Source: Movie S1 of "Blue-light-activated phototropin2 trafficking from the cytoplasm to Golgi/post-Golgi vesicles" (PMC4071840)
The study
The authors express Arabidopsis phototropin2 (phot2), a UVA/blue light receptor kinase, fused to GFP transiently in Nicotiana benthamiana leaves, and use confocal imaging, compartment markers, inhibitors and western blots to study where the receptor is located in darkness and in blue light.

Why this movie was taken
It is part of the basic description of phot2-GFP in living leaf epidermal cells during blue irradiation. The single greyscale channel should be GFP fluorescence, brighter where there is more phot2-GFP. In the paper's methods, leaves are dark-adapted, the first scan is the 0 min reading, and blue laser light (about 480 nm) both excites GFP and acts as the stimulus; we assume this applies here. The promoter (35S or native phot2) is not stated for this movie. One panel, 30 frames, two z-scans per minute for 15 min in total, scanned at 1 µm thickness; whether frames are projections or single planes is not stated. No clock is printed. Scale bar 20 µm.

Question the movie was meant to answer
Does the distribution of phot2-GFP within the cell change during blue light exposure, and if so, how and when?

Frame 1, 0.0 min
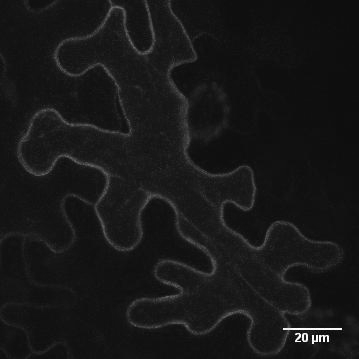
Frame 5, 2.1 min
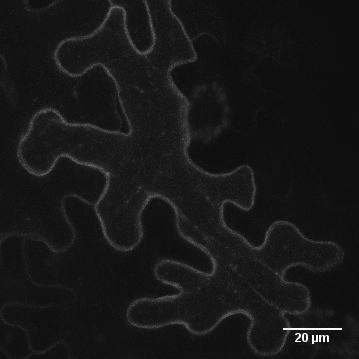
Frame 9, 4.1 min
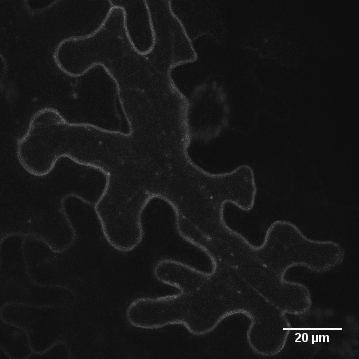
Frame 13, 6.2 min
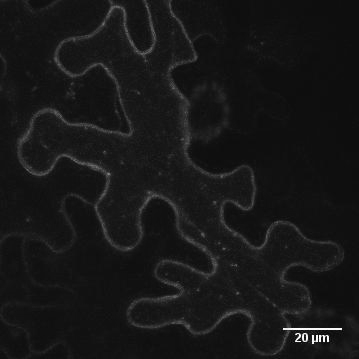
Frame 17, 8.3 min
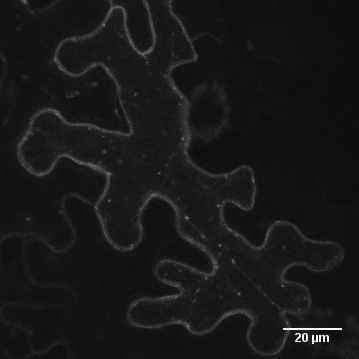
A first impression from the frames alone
A small fraction of phot2-GFP becomes punctate after a lag of about 1.5–2 min, and the puncta then gain signal for about 10 min before levelling off. Seen: interior spots are not evident at the first scan, faint ones appear at about 1.6–2.1 min, and they become brighter and more numerous until about 12 min. After that they mainly rearrange, while the peripheral line stays continuous. Established: LOV domains respond to light within seconds and Arabidopsis phot2 can move to the Golgi in blue light. Inference: a slower step after photoactivation, such as autophosphorylation-dependent recruitment, limits the response, and the plateau means limited compartment capacity or a balance of arrival and release. Part of the lag may be detection threshold.

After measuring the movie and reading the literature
Blue light gradually loads receptor into cell spots
In one leaf cell under blue light a few percent of a plant light receptor gathers into small spots that brighten over about 12 minutes, but the apparent two-minute delay can be explained by early spots being too faint to see, and the levelling-off is not uniform even within that cell.

What cannot be tested comes first. There is one movie and one bright cell, with no dark, LOV-dead, kinase-dead or marker movie. Cause, compartment and rate-limiting step therefore rest on the paper, and the threshold-free lag test I tried failed.

What is seen is clear. The cell begins with a smooth peripheral line and faint strands. Bright interior spots rise from none in frames 1-3 to 33 at frame 24, and the signal rises in 6 of 6 regions of the cell. Of 33 tracks, 28 slope upward, but only 20 do so beyond two standard errors; 12 are unclear and one falls. Constant spots put through the same linking clearly rise in only 2 of 59 cases, so the brightening is real. Lateral drift is under half a pixel and the membrane line is steady. Measured interior spots hold 2-3% of the cell's signal, so a visible membrane loss is not expected. Fusion of spots may contribute.

The lag is not established. The apparent delay moves from 1.7 to 2.9 min with the measure used, and faint spots are mostly missed. Artificial spots growing from time zero give apparent delays of 2-4 min. In a grid of smooth growth laws, zero lag fits best and 1.5-1.9 min worst, but zero-lag fits are too high at frame 4. A delay up to about a minute is open; a longer one is less likely but not excluded.

The plateau is mixed. The interior sum breaks at 12.4 min, and late tracks mostly stop rising (3 of 16 clearly up). Yet only 4 of 6 regions are flat or falling, signal at the cell edge and in dim neighbours keeps rising, and the whole-cell total slows by half rather than stopping. A capacity limit is not shown.

Autophosphorylation-dependent recruitment is not supported. Full-length kinase-dead receptor shows no spots at 5 min, but the kinase-dead kinase domain is punctate with or without light, and the authors argue for conformational release. Liscum notes a possible trans-phosphorylation confound.

All ten main figures were viewed. The paper already reports puncta within minutes, partial Golgi/TGN overlap and little membrane change; it plots no puncta time course. The nearest timed case I opened is NPH3 in the same leaf system, with a delay of 4-5 min and body number peaking at 10-15 min. What remains new is a one-cell growth curve for the paper's own result.

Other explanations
1) Real lag of 1.5-2 min: for, flat frames 1-4 and jump at frame 5; against, worst fit among tested lags (smooth growth laws and random spot sites only); 0.25. 2) Autophosphorylation-dependent recruitment as the slow step: for, full-length kinase-dead D720N shows no spots at 5 min; against, kinase-dead kinase domain is punctate irrespective of light and the authors argue for conformational release; trans-phosphorylation could confound. Untestable in this movie; 0.15. 3) Focus drift: for, z cannot be measured; against, lateral drift below 0.5 px and steady membrane line, all 6 regions rise, red-light negative in the paper; 0.07. 4) Autofluorescence or photodamage: for, no control movie; against, D720N under blue laser shows no spots at 5 min; 0.03. 5) Apparent brightening by fusion or clustering: for, late clusters are visible; against, spot number and total signal rise together; contributes, sole cause 0.07. 6) Capacity-limited plateau: for, interior break at 12.4 min and 4 of 6 regions flat or falling; against, 2 of 6 regions, edge zone and neighbours still rise; 0.2. 7) NPH3-like condensates: for, similar timing; against, Golgi/TGN markers and BFA; 0.05.

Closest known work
PMC4071840 (source, opened): same puncta induction, stable membrane and fluence dependence; lacks a time course. This is the nearest; what is left as new is only a growth curve from one cell. PMC8531446 (NPH3, opened passages): in N. benthamiana under 488 nm, cytosolic bodies start after about 4-5 min, brighten gradually, and number peaks at about 10-15 min; five replicates; different protein, released from the membrane, membraneless bodies. PMC4899458 (Liscum 2016, opened passages): reviews blue-light phot2-GFP on Golgi (Kong 2006, 2007, 2013), kinase requirement and Aggarwal's argument; phot1 moves within minutes; no phot2 time course in the passages read. PMC5014152 and PMC9802274 (opened passages): restate Golgi localization. Kong 2006 was not opened, so a phot2 time course there is not excluded.

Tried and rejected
First interior mask selected the wrong region and was discarded. Forced photometry at fixed sites, meant as a threshold-free lag test, failed because spots wander; its fits gave no usable lag, so it supports neither side. First simulations did not match the final brightness (a check too bright, a check one setting too dim), so a grid was run. My earlier count of 28 of 33 gaining tracks ignored fit error; with errors it is 20 of 33. Lateral drift and bleaching were checked and rejected; z drift cannot be measured.

